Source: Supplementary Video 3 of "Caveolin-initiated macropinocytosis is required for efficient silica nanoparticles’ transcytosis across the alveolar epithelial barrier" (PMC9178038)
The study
The authors add amorphous silica nanoparticles, which form agglomerates in suspension, to cultured human alveolar epithelial cells and use several kinds of microscopy to study how the cells handle them.

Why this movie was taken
It is part of the live imaging of particles together with candidate uptake proteins. A549 cells (human lung epithelial line) express GFP-Rabankyrin-5 (Rank-5, green), a protein previously reported on macropinocytic vesicles. Nominally 50 nm fluorescent silica particles are red. No inhibitor is mentioned. Each frame is a maximum intensity projection of confocal sections from the apical surface to 2.4 µm into the cell, so depth within that slab cannot be read. An edge filter was applied to the green channel in a companion movie; probably here too, but this is not stated. Two panes show the same field; the right one adds track lines (the authors call them kymographs) for selected agglomerates. The clock runs from 00:00 to 06:17, presumably min:sec. Scale bar 2 µm.

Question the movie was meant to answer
How are the particle agglomerates placed relative to Rank-5, and how does each move over time?

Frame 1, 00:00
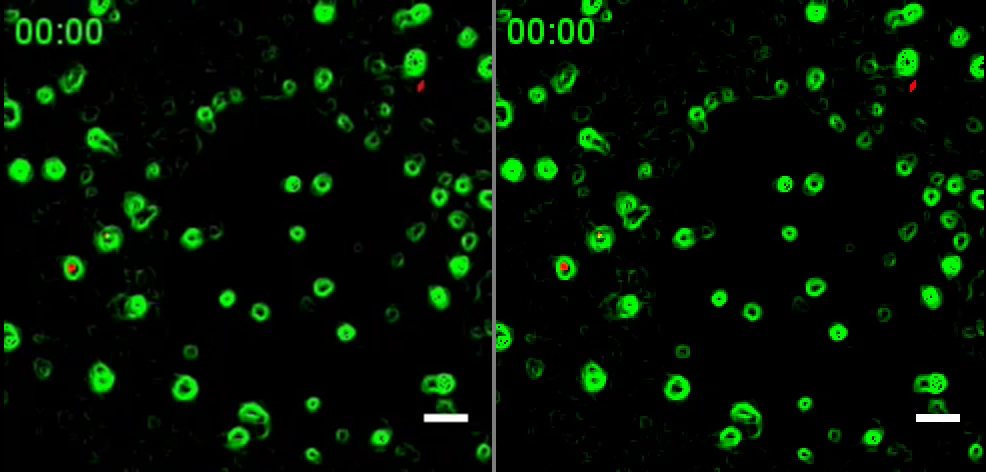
An A549 lung epithelial cell is sorting material it has taken in through a population of Rank-5-bearing vesicles near its apical side. In other work, Rabankyrin-5 is a Rab5 effector whose FYVE domain binds PI3P; it marks early endosomes and macropinosomes, and overexpressing it increases macropinosome number (PMC514490), so the GFP fusion may itself enlarge this compartment. Such vesicles normally fuse, mature and travel along microtubules. The movie asks whether silica agglomerates enter this compartment and then move with it.

At the start the compartment is well populated: about 40 bright Rank-5 rings, many roughly 0.5–1 µm across, fit protein on the limiting membrane around an unlabelled lumen, although edge filtering could sharpen or even create hollow centres. Some rings touch or pair up, which could mean docking, fusion or simple overlap. They crowd around a sparsely occupied central region, probably where the nucleus pushes up.

Three agglomerates stand out, each in a different relation to Rank-5. One sits within a ring, as cargo in a vesicle would; a smaller one overlaps a neighbouring vesicle; the third lies outside any clear ring, near a large Rank-5 structure. This projection collapses depth, but a depth series of the same cell that closely matches this time point shows the first two inside Rank-5 outlines within single sections, and the third only in the most apical section, with no ring. Enclosure of the first two is therefore likely here; shared movement would support it further.

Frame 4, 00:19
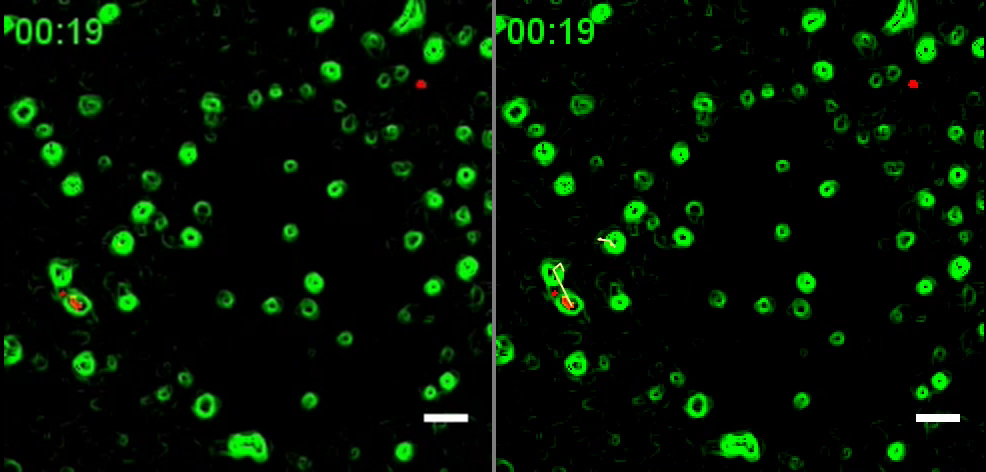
The cell is moving two of the three agglomerates along with Rank-5 vesicles, the co-movement that a still image could not show. The larger agglomerate only jittered inside its ring for about 13 s, then shifted nearly 2 µm and again lies within a Rank-5 ring. That step, about 0.3 µm/s, suits a motor run after a pause and is probably too fast and directed for diffusion of so large a vesicle. Microtubule motors are the usual drivers of early endosomes, but actomyosin is a real alternative in these cells: in a companion movie, particle compartments near the base of A549 cells hardly move under the myosin II inhibitor blebbistatin. Another Rank-5 ring now sits near the vacated spot, so a hand-over between vesicles cannot be excluded at 6 s sampling. A small particle signal has also appeared between the two rings, either a piece separated from the agglomerate or a new arrival from outside the slab.

The smaller agglomerate, now hard to see, tracks with its vesicle for roughly 0.7 µm, making chance overlap less likely. The third barely moves while Rank-5 structures around it rearrange, so it is not coupled to them; it may still be outside the cell.

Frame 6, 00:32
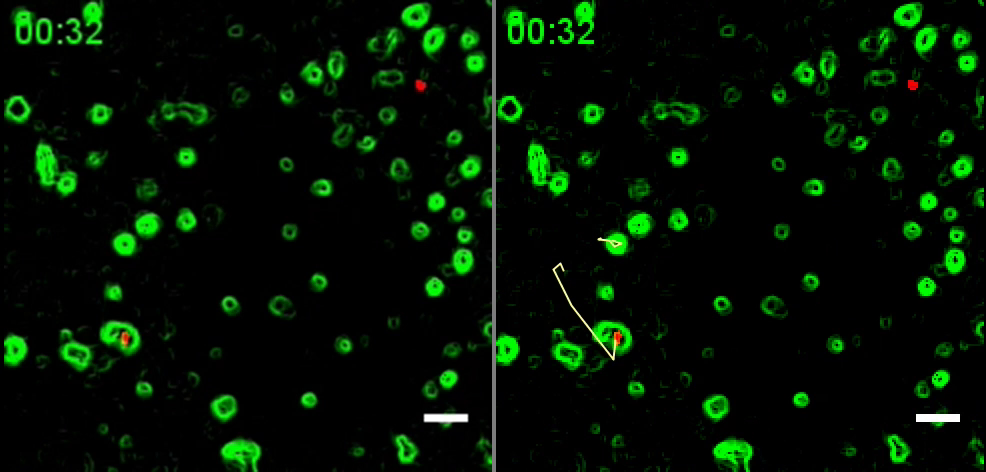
The cell keeps hauling the larger agglomerate with Rank-5 membrane. The cargo covers about 3 µm more in roughly its previous direction in 6–7 s, near 0.5 µm/s, then turns and backs up by just under 1 µm. A fast run followed by a reversal fits microtubule motors, perhaps opposing kinesin and dynein, although a change of track would look similar. Because Rank-5 surrounds the agglomerate at each sampled position, carriage by a vesicle is now more convincing than chance overlap.

After the reversal, the carrier looks broader and two-lobed, with the agglomerate to one side. It may be docking or fusing with another Rank-5 vesicle, possibly the one that trailed it along the same path, but overlap in depth could look the same. The small extra particle signal is gone, so its separation from the agglomerate remains unproven.

The smaller agglomerate's vesicle only jitters locally. The third agglomerate stays put, which argues against whole-cell drift.

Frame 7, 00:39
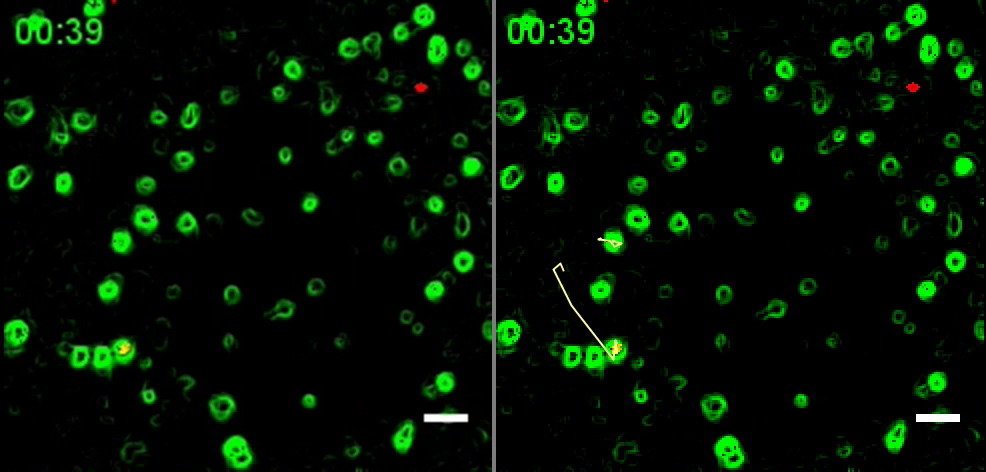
The cell has paused the larger agglomerate's long-range transport: the cargo shifts only about 0.5 µm in 7 s, under 0.1 µm/s, compared with about 0.5 µm/s during the run. It still overlaps Rank-5, now in a compact round vesicle at the end of a row of three touching vesicles. The broad two-lobed carrier has gone, and the middle vesicle probably corresponds to its other lobe. This weakens my earlier suggestion of fusion. Contact or overlap followed by separation fits better, although fusion and then fission between frames is possible. The cargo apparently stayed with one partner. The row may be early endosomes tethered together, as Rab5 effectors are known to promote, or simply vesicles held at the same stretch of microtubule.

The smaller agglomerate's vesicle remains nearly in place, though its particle signal cannot be made out. The third agglomerate also stays put while nearby Rank-5 vesicles rearrange, so it still looks uncoupled from them.

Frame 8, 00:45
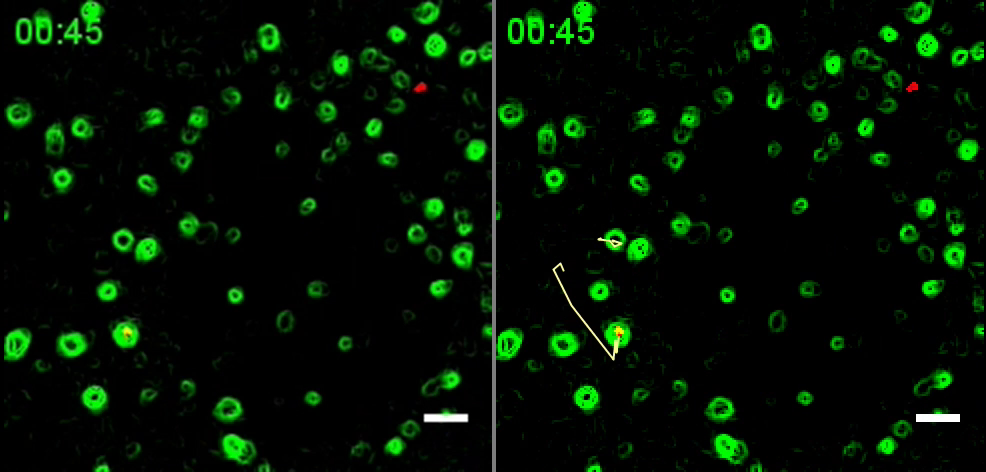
The cell has moved the larger agglomerate's carrier away from its neighbours, breaking up the row of three. The cargo shifts about 0.75 µm in 6 s, roughly 0.1 µm/s, and remains within a Rank-5 vesicle, so membrane and particle again changed position together. The small shift at 00:39 had taken the cargo back toward its turning point; it now resumes the direction of the reversal, much more slowly than the earlier run. Such back-and-forth could come from weak or opposing motor pulling or from local jostling. The separation argues against a stable tether holding the row together.

Of the two former partners, one large Rank-5 ring now lies about 2.4 µm from the carrier, and another has appeared below it. Most simply, the partners dispersed, but they could have fused while a new vesicle entered the slab.

The smaller agglomerate's vesicle stays put, now with an open lumen and no discernible particle signal, so its cargo cannot be confirmed. The third agglomerate remains stationary as nearby vesicles shift.

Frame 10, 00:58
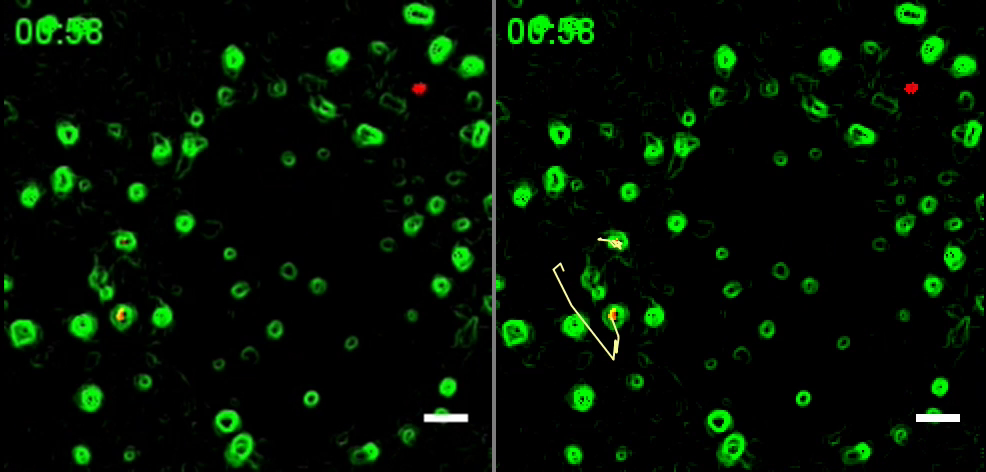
The cell moves the larger agglomerate in a stop-and-go pattern, and Rank-5 membrane stays around it throughout. The carrier holds still for about 7 s, then shifts roughly 0.8 µm in the next 6 s, continuing away from the turning point. At about 0.1 µm/s averaged over that step, this could be a brief motor-driven step between pauses or jostling by surrounding cytoplasm. The cargo now lies against one side of the vesicle, so it may be shifting within the lumen, or the vesicle may have turned.

The smaller agglomerate is detectable again inside its nearly stationary vesicle. The earlier loss was therefore probably low signal or depth, not release, although arrival of a new particle cannot be excluded. Its large Rank-5 neighbour has moved off without visibly taking the cargo.

Another large Rank-5 vesicle appears within about 2 µm of the larger carrier, having probably risen from below or travelled in quickly. The third agglomerate remains fixed while vesicles around it change places.

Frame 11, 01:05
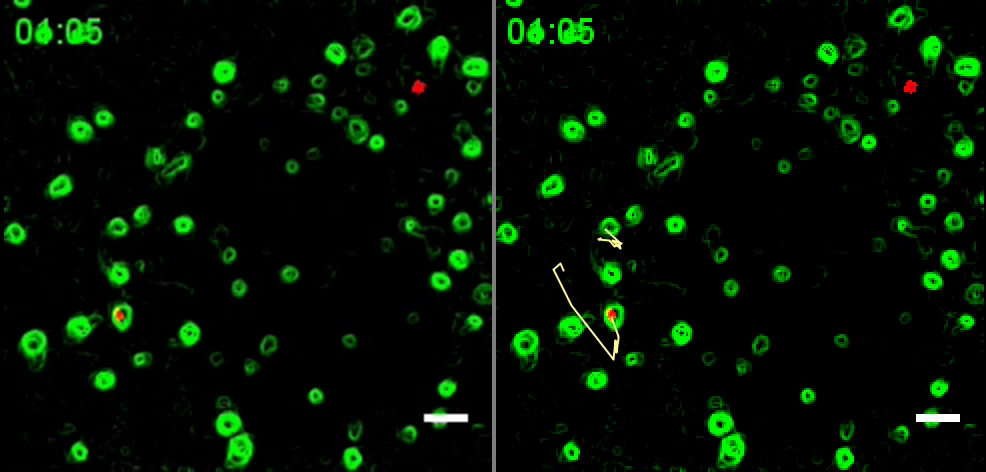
The cell now moves the smaller agglomerate's vesicle while the larger one's carrier pauses, so each vesicle keeps its own schedule. After some 25 s of mostly local jitter, the smaller cargo's track steps about 0.8 µm in 7 s, roughly 0.1 µm/s, and ends at the edge of a Rank-5 ring. A short motor pull or a push from crowded neighbours would both fit. The particle signal is again too weak to see, and a second ring has appeared about 1 µm away, so the carrier's identity rests mostly on the track.

The larger agglomerate stays within its Rank-5 ring, still against the same side with open lumen beside it. That persistence makes free tumbling inside the vesicle less likely and could mean the silica adheres to the inner membrane, though two frames are thin evidence. Nearby vesicles shift by a micrometre or more meanwhile, so its pause is local. The third agglomerate remains fixed as Rank-5 vesicles around it rearrange.

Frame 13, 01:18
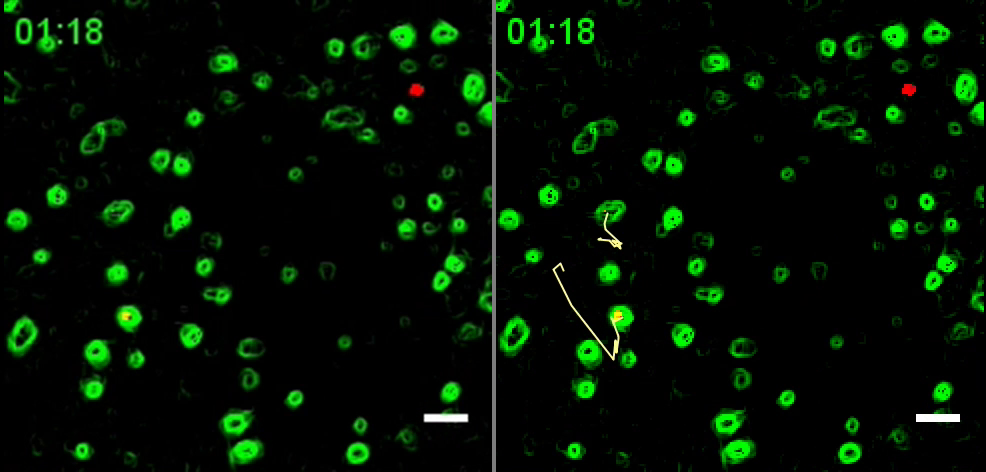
The cell is probably fusing the smaller agglomerate's vesicle with a Rank-5 neighbour, the kind of homotypic fusion by which early endosomes and macropinosomes grow. The ring that lay about 1.3 µm away first joins it in a two-lobed outline, with the particle visible in the original lobe. Some 7 s later there is one oval Rank-5 ring, roughly 1.4 µm long, around an apparently shared lumen, with a faint particle signal near its end. Loss of the dividing membrane favours fusion over simple docking, but overlap in depth or a departing partner is possible, so the oval must persist to settle it. The particle's return supports the carrier identity I had drawn mainly from the track, which advances about 0.8 µm in 13 s.

The larger agglomerate moves only about 0.3 µm and stays with its vesicle, which now looks rounder with little open lumen. Its cargo lies nearer the centre, weakening the case for adhesion to one side. The third agglomerate remains uncoupled from its shifting Rank-5 neighbours.

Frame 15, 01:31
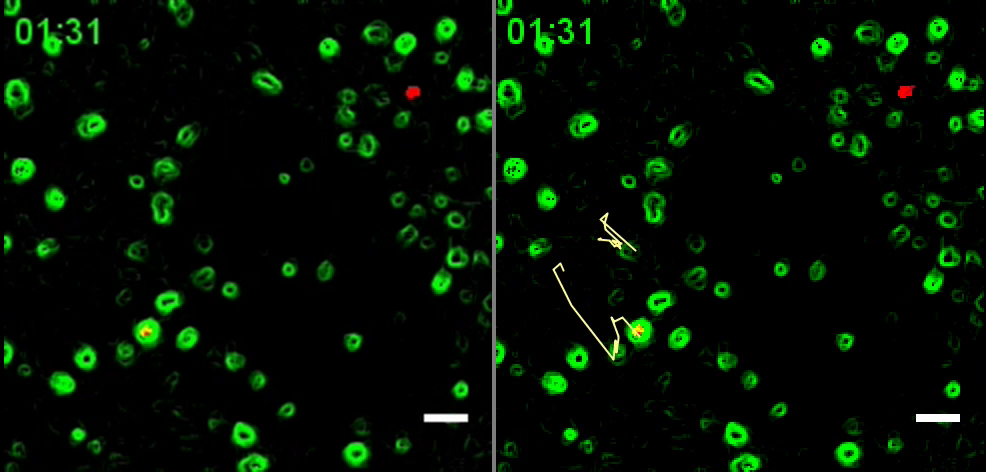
The cell now sends the smaller agglomerate's vesicle on a longer run, while it moves the larger carrier only in short steps. My probable fusion at 01:18 did not hold up. The oval gave way within about 6 s to a compact Rank-5 ring, just under 1 µm across, around a faint particle signal, so transient docking or overlap now fits at least as well. Fusion followed by rounding or fission remains possible.

The smaller cargo's track then jumps about 2 µm in 7 s, near 0.3 µm/s, back past the site of its earlier jitter. That pause-then-run pattern suggests a motor run along a microtubule. Its endpoint lies on a dim ring with no visible particle, so the vesicle may have sunk toward the slab's lower limit, or the track may have been assigned to a different vesicle.

The larger agglomerate turns and covers about 1.2 µm in 13 s, still within Rank-5 membrane and close to, but distinct from, its neighbours. The third again barely moves.

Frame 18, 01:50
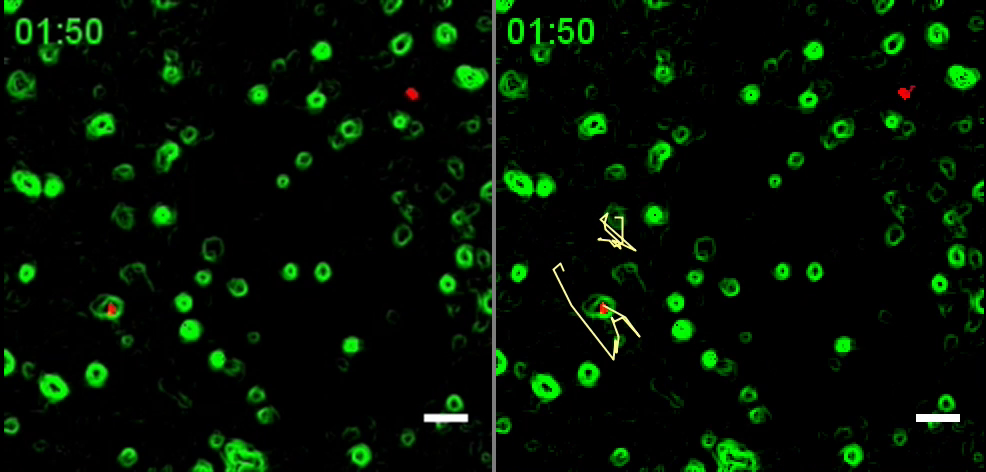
The cell carries both Rank-5-associated cargoes back toward the upstream part of the larger one's path, and the larger carrier changes form. The larger agglomerate covers about 1.9 µm in 19 s, its steps lengthening from roughly 0.4 to 1.1 µm, which could be a gradually strengthening motor pull. Its compact vesicle first opens, then becomes a broader, dimmer, overlapping outline about 1.5 µm long, with the particle in one lobe. Docking or fusion with a weakly labelled vesicle would explain this, as would flattening, partial exit from the slab or Rank-5 loss; one frame cannot decide.

The smaller particle reappears within a dim ring near the last track endpoint, so the doubtful track at 01:31 was probably right. Both then shift about 1.3 µm in 7 s before the particle fades again.

A large, bright particle signal, over 1 µm long, overlaps a large Rank-5 vesicle at 01:44 only and vanishes while the vesicle remains. That most simply fits a free agglomerate drifting past in the medium, as another movie of this study shows; contact is possible, but uptake is not demonstrated. The third agglomerate stays fixed.

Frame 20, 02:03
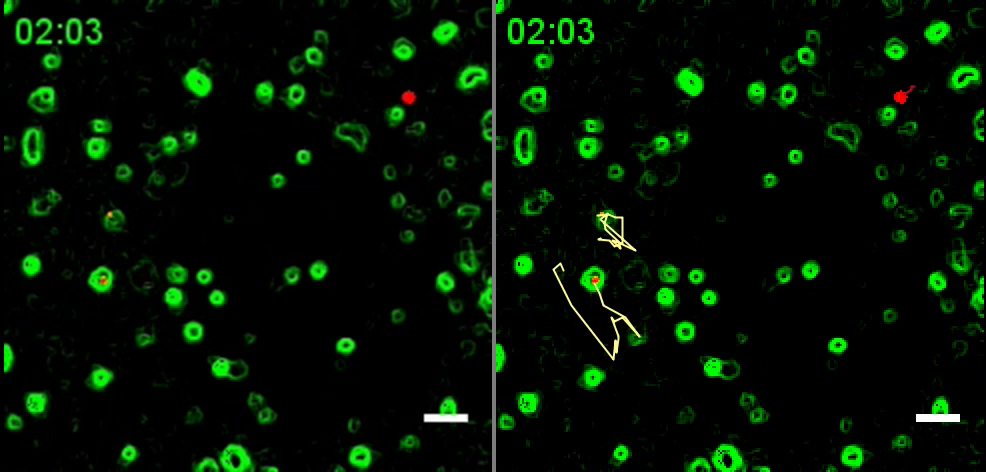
The cell is slowing the larger agglomerate's carrier after a run: the cargo covers about 1 µm in the first 7 s, then only about 0.4 µm in the next 6 s, still heading upstream. Its vesicle becomes a compact, strongly labelled Rank-5 ring about 1.1 µm across, with the particle inside the outline at both later time points. This recovery argues against the lasting Rank-5 loss I considered at 01:50. Temporary flattening, partial exit from the slab or overlap with a dim vesicle fits better; fusion followed by rounding remains possible.

The smaller agglomerate's particle returns on its dim vesicle, and the two shift together by about 0.6 µm, strengthening their association. The particle ends at the ring's edge, where projection cannot separate inside from outside.

The third agglomerate is not strictly fixed: its track shows a slow net drift of roughly 0.7 µm since the start. Its signal also covers about twice the area it did early on, so more of it may lie in the slab, or more particles may have joined it. No Rank-5 ring surrounds it, so the drift suggests passive displacement rather than vesicle transport.

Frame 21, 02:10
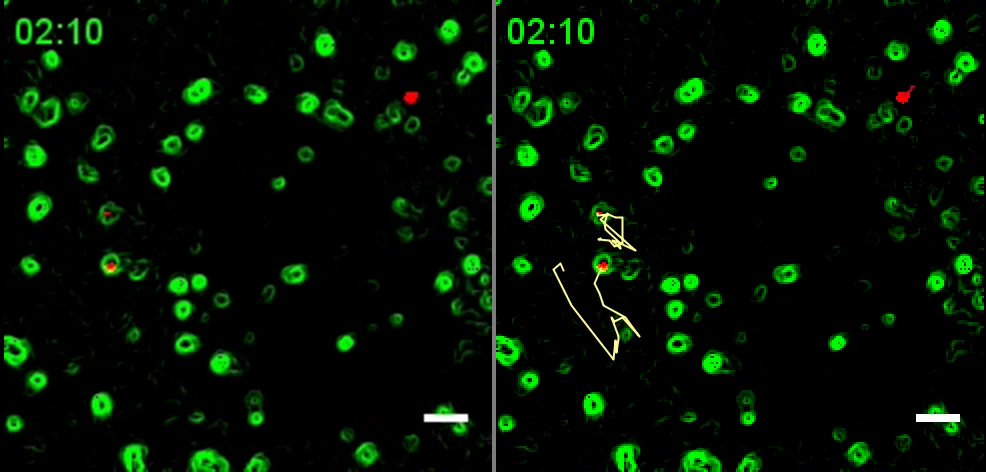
The cell keeps hauling the larger agglomerate upstream in a Rank-5 vesicle: cargo and ring shift together by about 0.75 µm in 7 s, roughly 0.1 µm/s. The slowdown at 02:03 was therefore a brief lull, not the end of the run, which fits intermittent motor engagement. The ring is slightly smaller, about 0.9 µm, and has an open lumen again, with the particle against its trailing side. The cargo may be shifting inside, or the vesicle may have turned. A dim Rank-5 vesicle now lies almost against the carrier; given the earlier contacts that separated, this could be docking or simply proximity.

The smaller agglomerate pauses, moving only about 0.1 µm, while its dim ring re-forms around it so that the particle lies within the outline, no longer at the edge. That weakly favours enclosure, but projection and the faint membrane leave it open.

The third agglomerate stays put as small, weak Rank-5 rings gather within about 1 µm without surrounding it.

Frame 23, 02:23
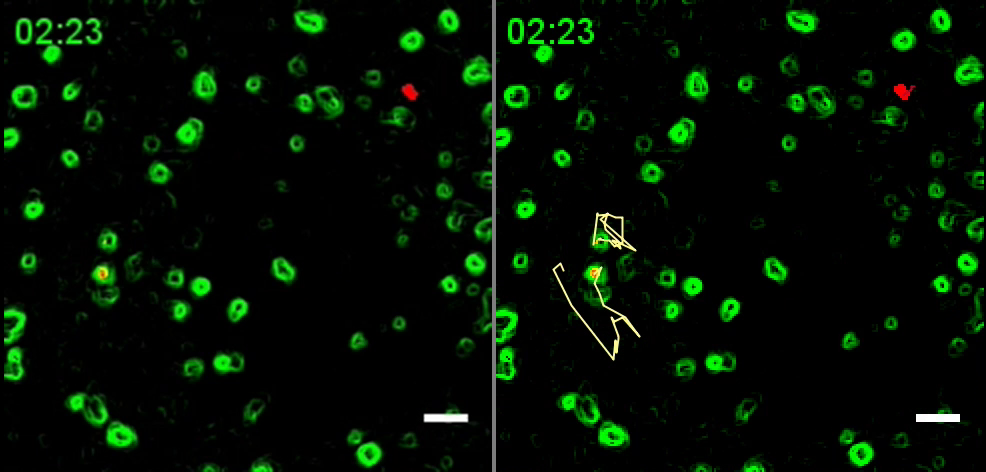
The cell has ended the larger agglomerate's upstream run and is bringing the two cargo-bearing vesicles closer together. The larger cargo turns back and shifts about 0.5 µm in 6 s, then nearly stops, still within Rank-5 membrane. The smaller agglomerate's vesicle moves toward it by roughly 1.2 µm in 13 s, narrowing the gap between particles from about 2.4 to 1.5 µm. Motor transport to a shared region would explain this, but so would unrelated short movements.

The smaller vesicle's ring also becomes more compact and brighter as its faint particle returns inside the outline. It may have risen into the slab or gained Rank-5; replacement by another vesicle is less likely but possible, because the particle was lost midway.

The dim neighbour beside the larger carrier stays separate, weakening my docking suggestion at 02:10. A different dim vesicle now touches the carrier from behind, without visible fusion. The third agglomerate drifts only about 0.3 µm, with no Rank-5 ring around it.

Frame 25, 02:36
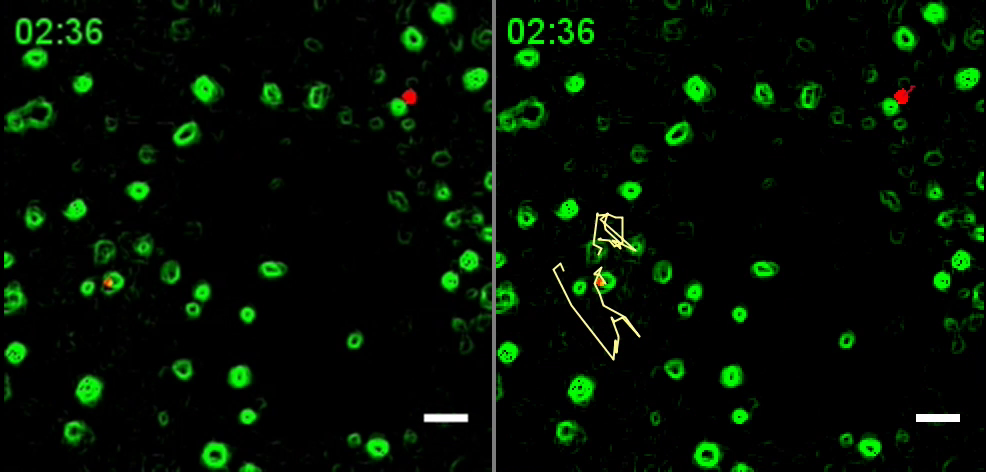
The cell is keeping its two cargo-bearing vesicles near each other without merging them. Both barely move for 6 s, then shift roughly 0.45 µm in the same direction over the next 7 s, holding the particles' last clear spacing of about 1.4 µm. A shared microtubule or local cytoplasmic movement could explain this parallel step, but one step may be coincidence. The smaller particle shows at its ring's edge midway, then fades as the ring broadens and dims, so its final position rests on the track.

The larger carrier has an open lumen again, and its agglomerate sits first at one edge, then at another. Rolling along the inner membrane or vesicle rotation would fit. The dim vesicle touching it at 02:23 is no longer recognizable, while a compact ring beside it stays separate, so fusion remains unproven.

A compact Rank-5 vesicle now rests against the third agglomerate for two successive time points without enclosing it. That is the clearest contact so far, but depth could mimic it.

